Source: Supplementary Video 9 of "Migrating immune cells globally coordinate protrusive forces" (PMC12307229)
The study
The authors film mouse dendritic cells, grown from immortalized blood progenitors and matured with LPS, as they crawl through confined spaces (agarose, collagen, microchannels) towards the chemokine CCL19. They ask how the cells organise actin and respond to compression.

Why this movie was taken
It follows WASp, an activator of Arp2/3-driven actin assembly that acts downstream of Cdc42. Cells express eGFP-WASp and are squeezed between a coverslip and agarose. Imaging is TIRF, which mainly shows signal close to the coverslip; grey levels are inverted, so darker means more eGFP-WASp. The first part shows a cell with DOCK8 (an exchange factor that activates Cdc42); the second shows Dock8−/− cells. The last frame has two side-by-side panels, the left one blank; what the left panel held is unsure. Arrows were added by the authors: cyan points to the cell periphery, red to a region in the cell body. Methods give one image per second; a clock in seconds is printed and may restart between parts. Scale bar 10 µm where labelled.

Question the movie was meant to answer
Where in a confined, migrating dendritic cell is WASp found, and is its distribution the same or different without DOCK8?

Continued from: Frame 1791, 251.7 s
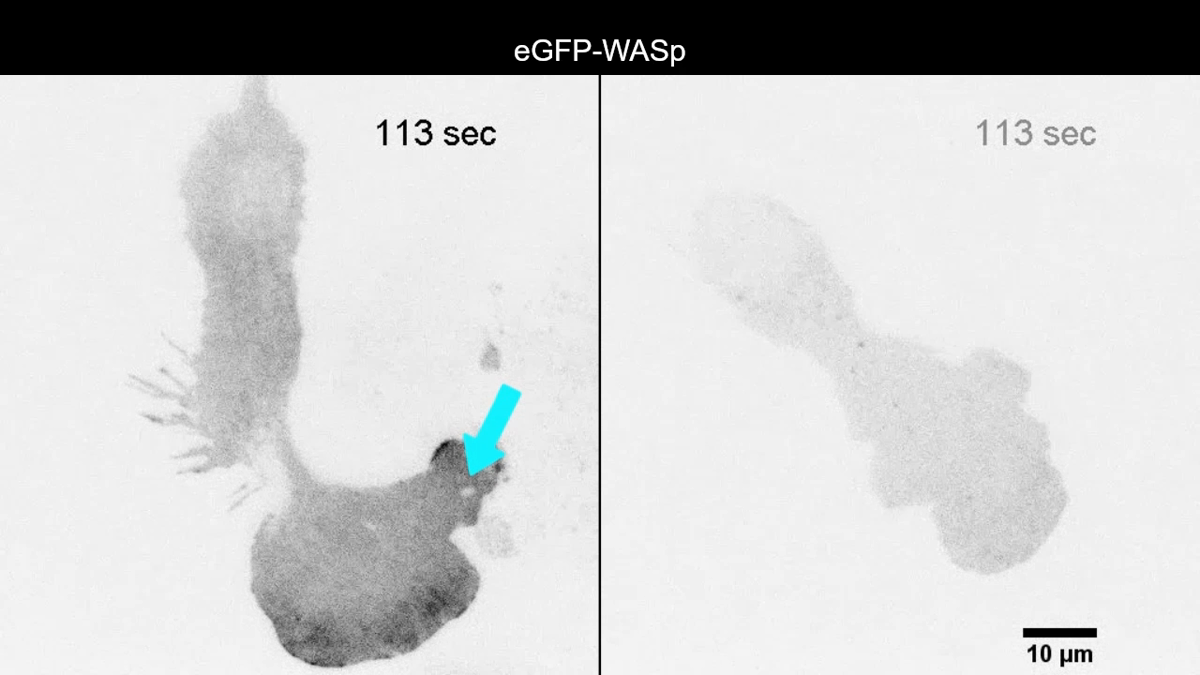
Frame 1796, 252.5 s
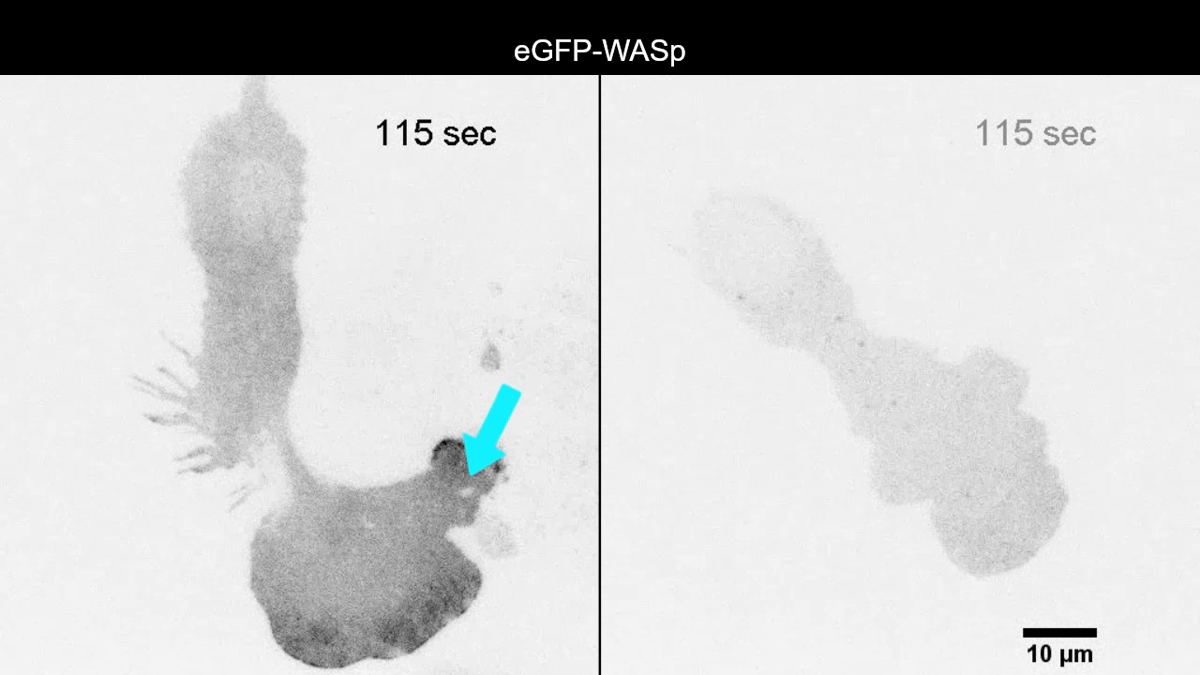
The DOCK8-deficient cell holds WASp at the front sites it had just recruited to, with little change in shape over these two seconds. eGFP-WASp still lines the small knob's edge at 115 s, and the signal now seems to reach further around its side and into its interior, although the knob has not clearly grown. The recruiting signal therefore outlasts its first appearance, and any protrusion it drives is not yet measurable. In the main lobe's flank, WASp remains in a mottled band behind the edge, slightly more broken into patches than before, probably because molecules keep exchanging at the membrane.

The small enclosed pale spot persists. The body and its spiky probable retraction fibres stay put, with no cluster near the presumed nucleus. The second cell keeps a few isolated puncta along its body and neck. The comparison is unchanged: peripheral WASp without DOCK8, but no visible central pool.

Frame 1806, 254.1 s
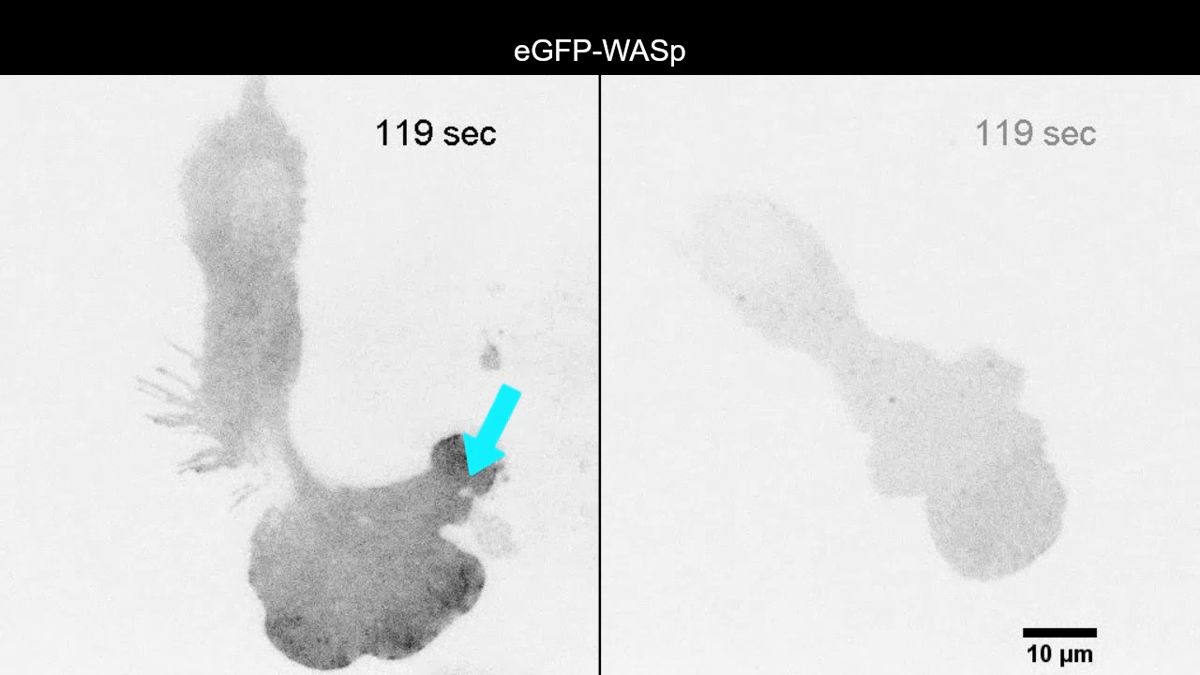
The DOCK8-deficient cell now appears to turn its recruited WASp into slight protrusion. The knob's tip moves out by only about 0.2 µm between 115 and 119 s on the printed clock, just after eGFP-WASp peaked there. At the same time the sharp rim weakens and the signal becomes more even across the knob, as if WASp leaves the very edge while staying enriched behind it. This order fits WASp-driven Arp2/3 actin pushing the membrane, but pressure could also inflate the knob, and a thicker or closer-pressed knob would look denser throughout.

The main lobe's corner beside the cleft also rounds and bulges slightly, with eGFP-WASp gathering in a patch just behind it, so enrichment and outward movement coincide at two sites without DOCK8.

The body and its spiky fibres stay put, with no cluster near the presumed nucleus. In the second cell, puncta in the neck fade within seconds, while one beside the presumed nucleus and one farther forward remain, so single sites differ in lifetime but do not build a central pool.

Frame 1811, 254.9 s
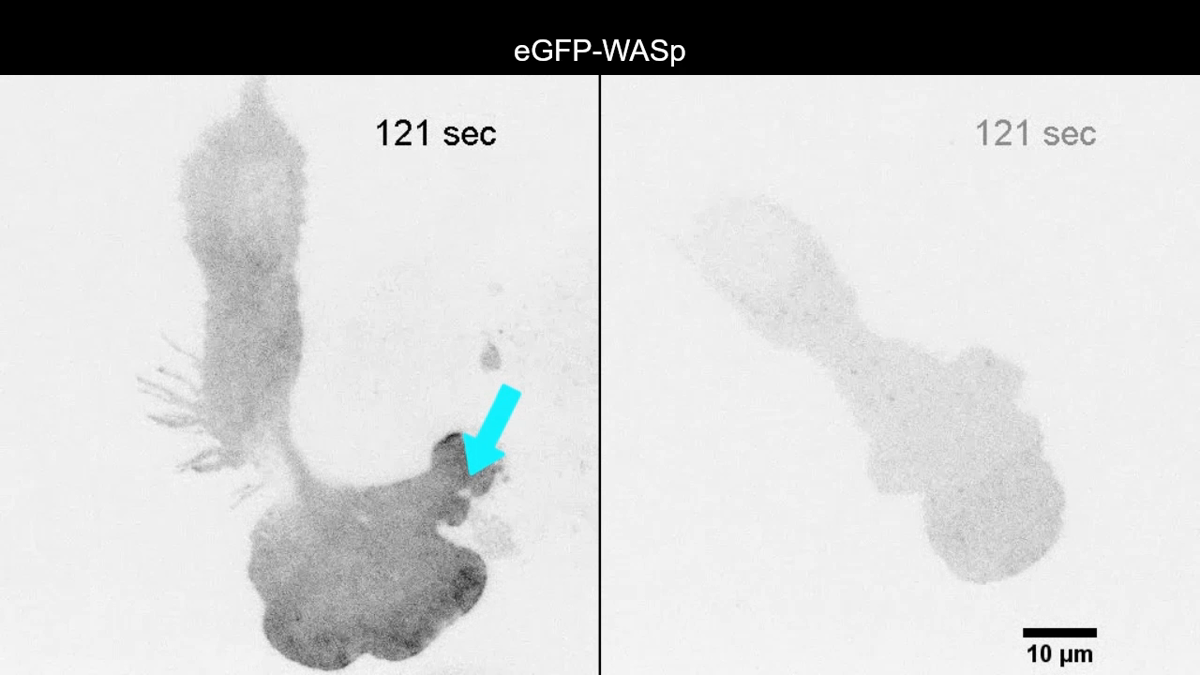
The DOCK8-deficient cell lets WASp drain from its knob while the tip keeps creeping out. By the printed clock, eGFP-WASp at the tip, highest near 115 s, has fallen further at 121 s; the interior pales too, so a thin rim along the tip is what still stands out rather than a new build-up. The tip advances about 0.3 µm in these two seconds and about 0.7 µm since 113 s, so protrusion continues after the WASp peak. That lag fits an Arp2/3 actin network that outlasts its activator, although pressure could contribute. Thicker cytoplasm or closer contact alone would not readily explain a signal that falls as the knob grows.

In the main lobe's corner, WASp condenses from a band into a compact patch behind a nearly stationary edge. The pale spot now appears to open outward through a narrow cleft, which weakens the earlier idea that the lobules were closing around it.

The body still shows no central cluster, and the second cell has only faint, scattered puncta.

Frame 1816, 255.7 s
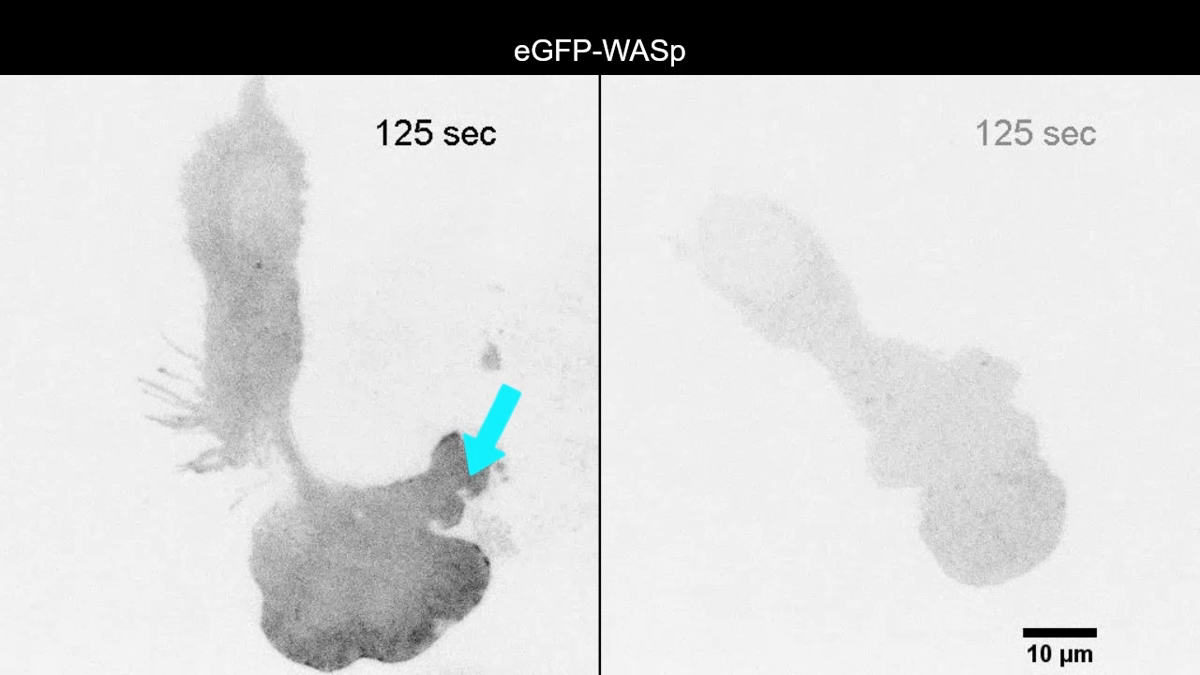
The DOCK8-deficient cell breaks up one WASp patch and builds another enrichment at the same stretch of front, this time at the very edge. By the printed clock, the compact eGFP-WASp patch in the main lobe's corner loosens by 123 s, and by 125 s WASp lies in a broader zone with small dense spots along the margin. The corner meanwhile bulges by about half a micrometre and narrows the cleft beside it. Protrusion following the patch fits Arp2/3-driven actin assembly, although pressure could contribute. At the knob, the tip rim shrinks to a small spot by 125 s without clear advance, again showing recruitment that lasts only seconds.

A single punctum appears just ahead of the presumed nucleus at 123 s and persists at 125 s. The body can therefore still accumulate WASp near the coverslip without DOCK8, but one punctum is far from the first cell's cluster. The second cell shows only faint, changing puncta.

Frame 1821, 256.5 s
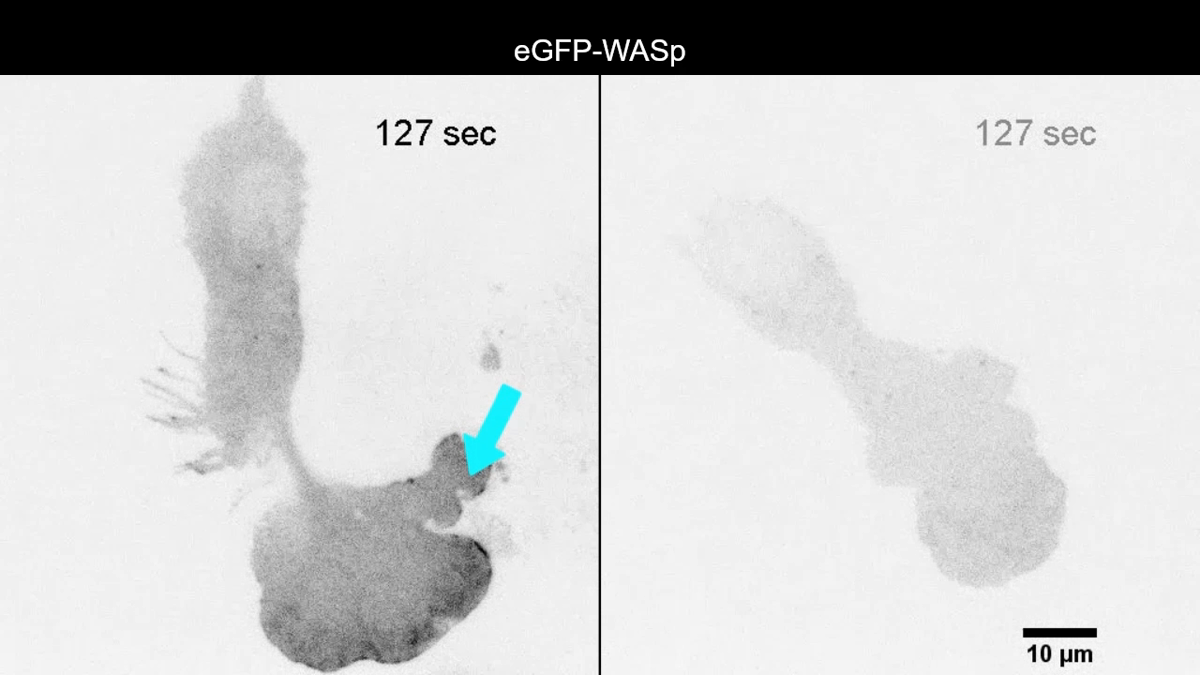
The DOCK8-deficient cell concentrates WASp at the very edge of its main lobe. The small spots on the corner's margin at 125 s become a sharp, dense eGFP-WASp streak, roughly 2-3 µm long, by 127 s, while a broader mottled zone remains behind it. The spots probably grew or merged as more WASp bound there, through Cdc42 activated by another exchange factor or an input that bypasses Cdc42. The corner has not clearly advanced, so protrusion has not yet followed this round. At the knob, the tip spot fades and weak enrichment appears lower on its edge, while a punctum strengthens on the concave margin leading to it. Recruitment therefore keeps shifting between sites along the periphery.

In the body, the punctum ahead of the presumed nucleus persists and a second becomes clear behind the neck. Central recruitment without DOCK8 is thus sparse rather than absent, still unlike the first cell's cluster. The second cell is essentially unchanged.

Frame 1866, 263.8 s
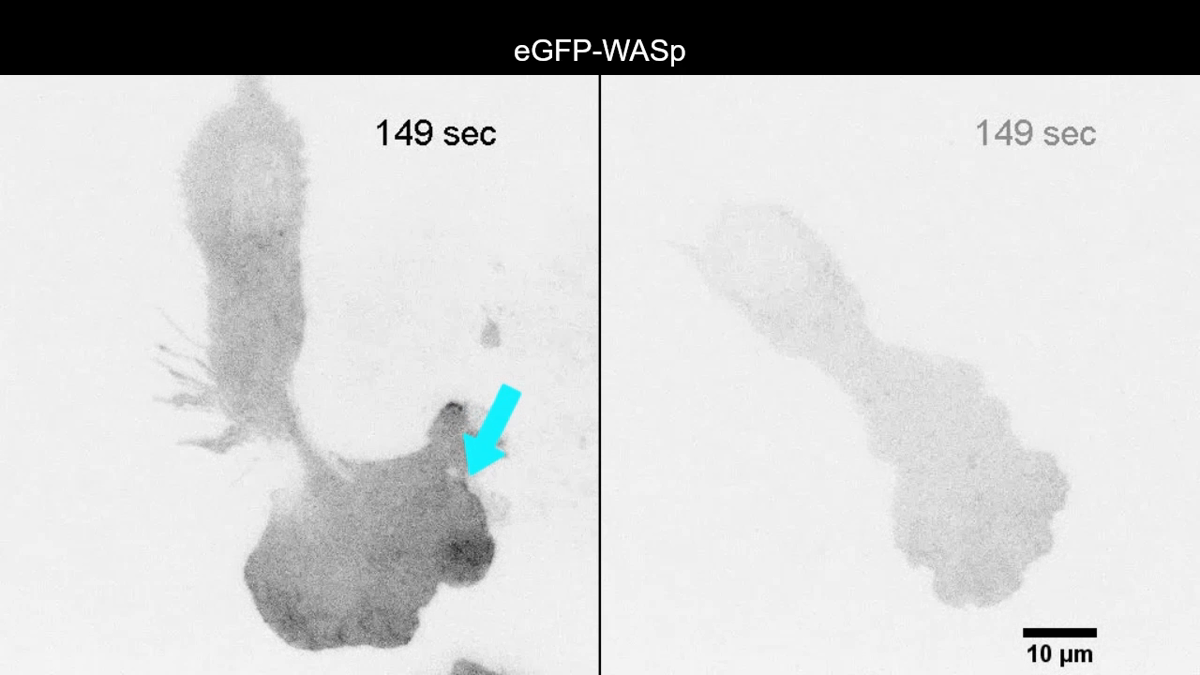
The DOCK8-deficient cell turns WASp recruitment at two neighbouring fronts into protrusion, and the fronts close the cleft between them. By the printed clock, the main lobe's eGFP-WASp streak spreads along its edge at 131 s. The corner then grows several micrometres toward the knob, leaving only a small pale spot of the cleft by 149 s; this revives the closing idea that I had weakened. As the edge enrichment fades, WASp gathers behind it in a patch several micrometres wide, while the neighbouring margin pulls in and leaves a bulge.

The knob goes through another round. Its rim builds again from about 131 s and peaks around 136 s, roughly 20 s after the previous peak; the tip, which had slipped back slightly, then advances about 1 µm by 143 s as the rim narrows. Enrichment preceding extension fits Arp2/3-driven actin assembly, still without proof of causation.

The body stays in place; its few puncta become hard to see by 149 s and no cluster forms. The second cell's smooth front becomes scalloped and creeps forward without a strong WASp rim, so its protrusion does not visibly require such enrichment, although its dim signal could hide it.

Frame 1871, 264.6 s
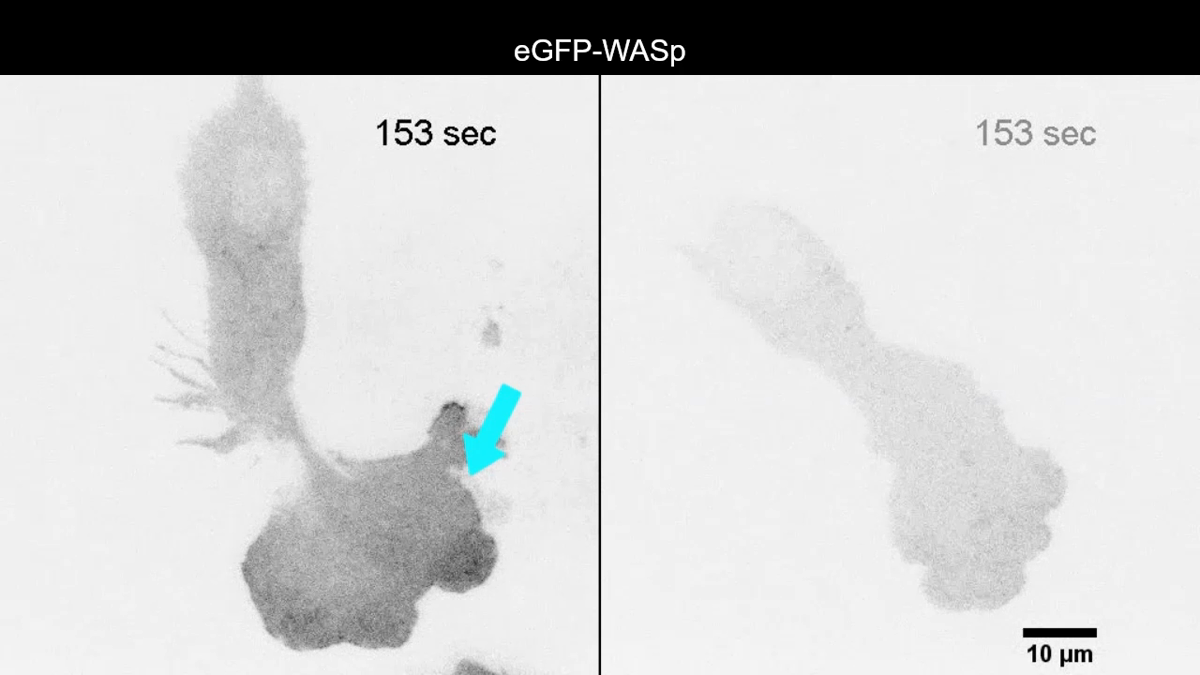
The DOCK8-deficient cell lets its dense WASp patch disperse while the cleft beside it reopens. Between 149 and 153 s on the printed clock, eGFP-WASp in the main lobe's bulge becomes paler and more even. Molecules probably leave the membrane faster than they are replaced, and some may spread into nearby cytoplasm. The bulge hardly advances, but the margin between it and the cleft pulls in slightly, so the enclosed pale spot joins the outside again. The closure I described was therefore incomplete and reversible; local loss of actin support or contraction could explain it, though neither is imaged.

At the knob, WASp remains in a narrow cap at a nearly stationary tip, so recruitment continues there as it declines in the bulge. This separate timing favours local control of WASp that does not require DOCK8.

The body stays in place with only faint specks and no central cluster. The second cell shows a brief punctum in its front at 151 s, but no strong rim.

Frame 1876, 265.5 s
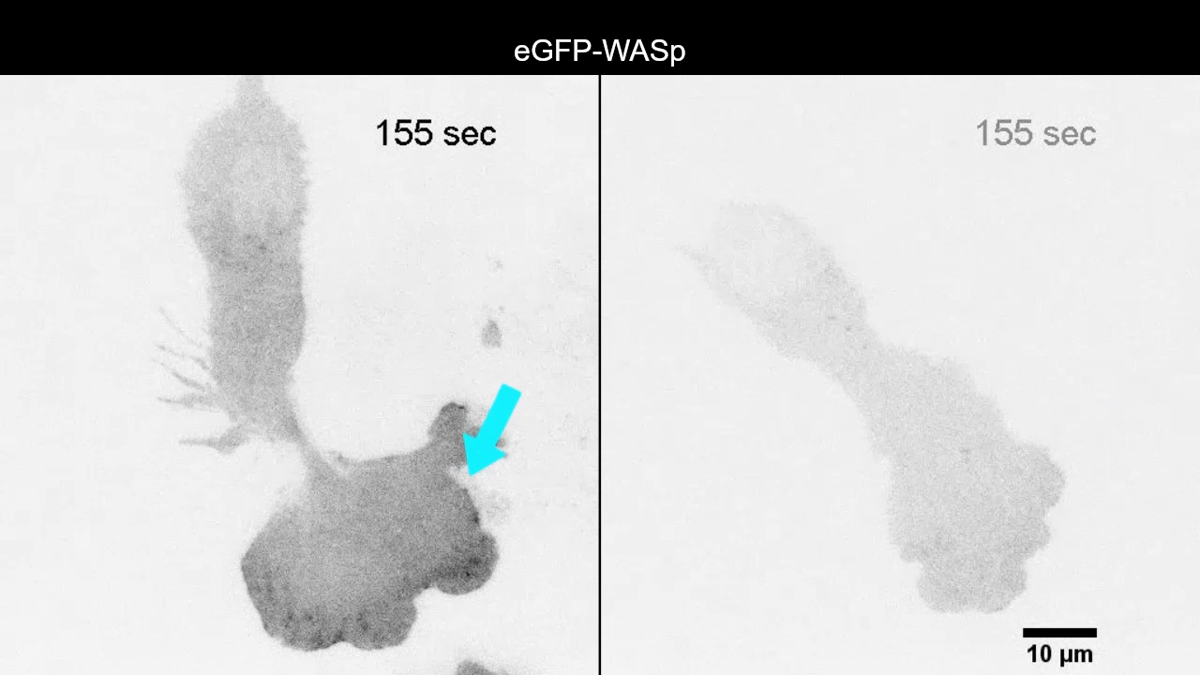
The DOCK8-deficient cell again redistributes WASp around a nearly stationary front. By 155 s on the printed clock, the dense eGFP-WASp cap on the knob has mostly gone, leaving a small spot on one side of the tip and a more even signal below. In the main lobe's bulge, the broad patch thins further into a narrow band near the lower margin, while small spots appear along the edge facing the cleft. Faint puncta and streaks also become clearer behind the lobe's opposite margin. Turnover within two seconds at several separate sites again suggests short-lived local recruitment without DOCK8, probably too brief here for actin to move the edge measurably. The cleft stays open.

In the body, a few faint puncta are clearer just ahead of the presumed nucleus, but they remain sparse and form no cluster like the first cell's. The second cell shows isolated puncta in its neck and front, again without a strong rim.

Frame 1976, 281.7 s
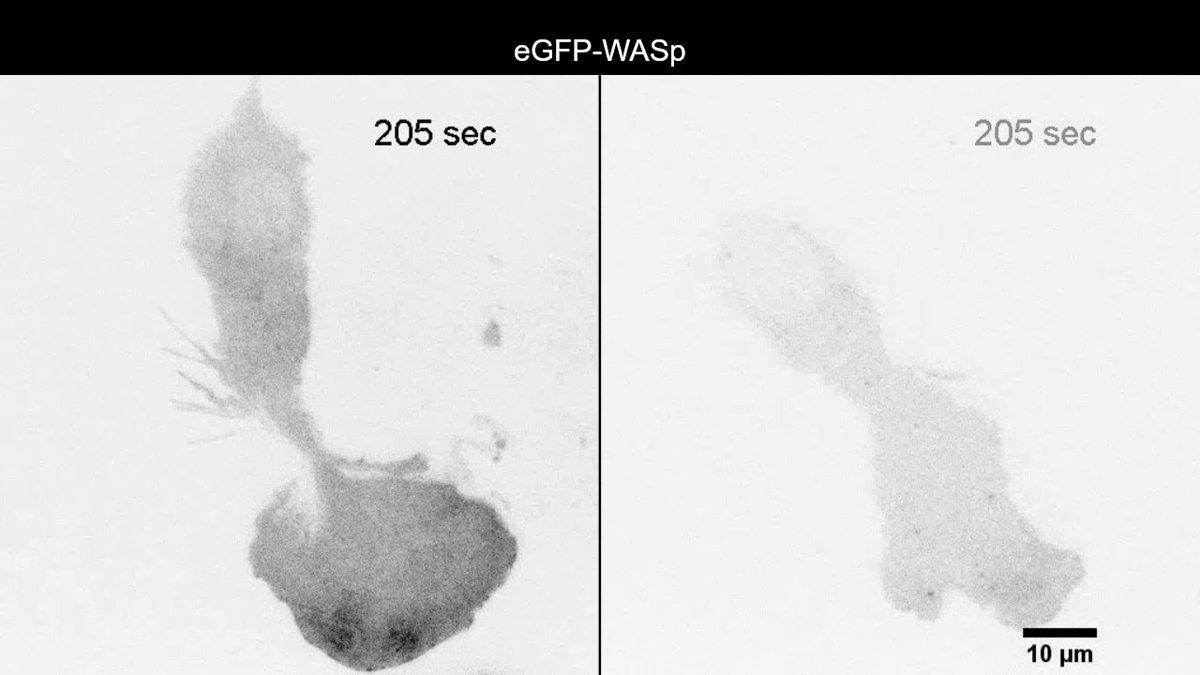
The DOCK8-deficient cell consolidates its divided margin into one broad front. By the printed clock, a sharp eGFP-WASp rim lines the notch beside the cleft at 167-171 s; the main lobe's notches fill in by about 179-183 s, while the knob loses its dense WASp, withdraws and thins to a strand by 205 s. The winning lobe gains roughly 3 µm, perhaps helped by cytoplasm from the knob. eGFP-WASp enriches along its flank at 179 s, broadens around the leading margin by 189 s, then gathers in two dense patches behind the tip at 205 s. This shift fits recruitment following, or guiding, the dominant protrusion without DOCK8.

A dense pair of spots appears on the margin near the neck at 171-179 s, then vanishes by 189 s, so strong recruitment can occur away from the leading edge, but briefly. The body hardly moves. One bright punctum with a fainter partner sits just ahead of the presumed nucleus from about 163 to 177 s and is gone by 185 s: WASp can reach the central site without DOCK8, yet no cluster forms. The second cell splits its front into two lobes with scattered puncta, while its rear creeps forward.

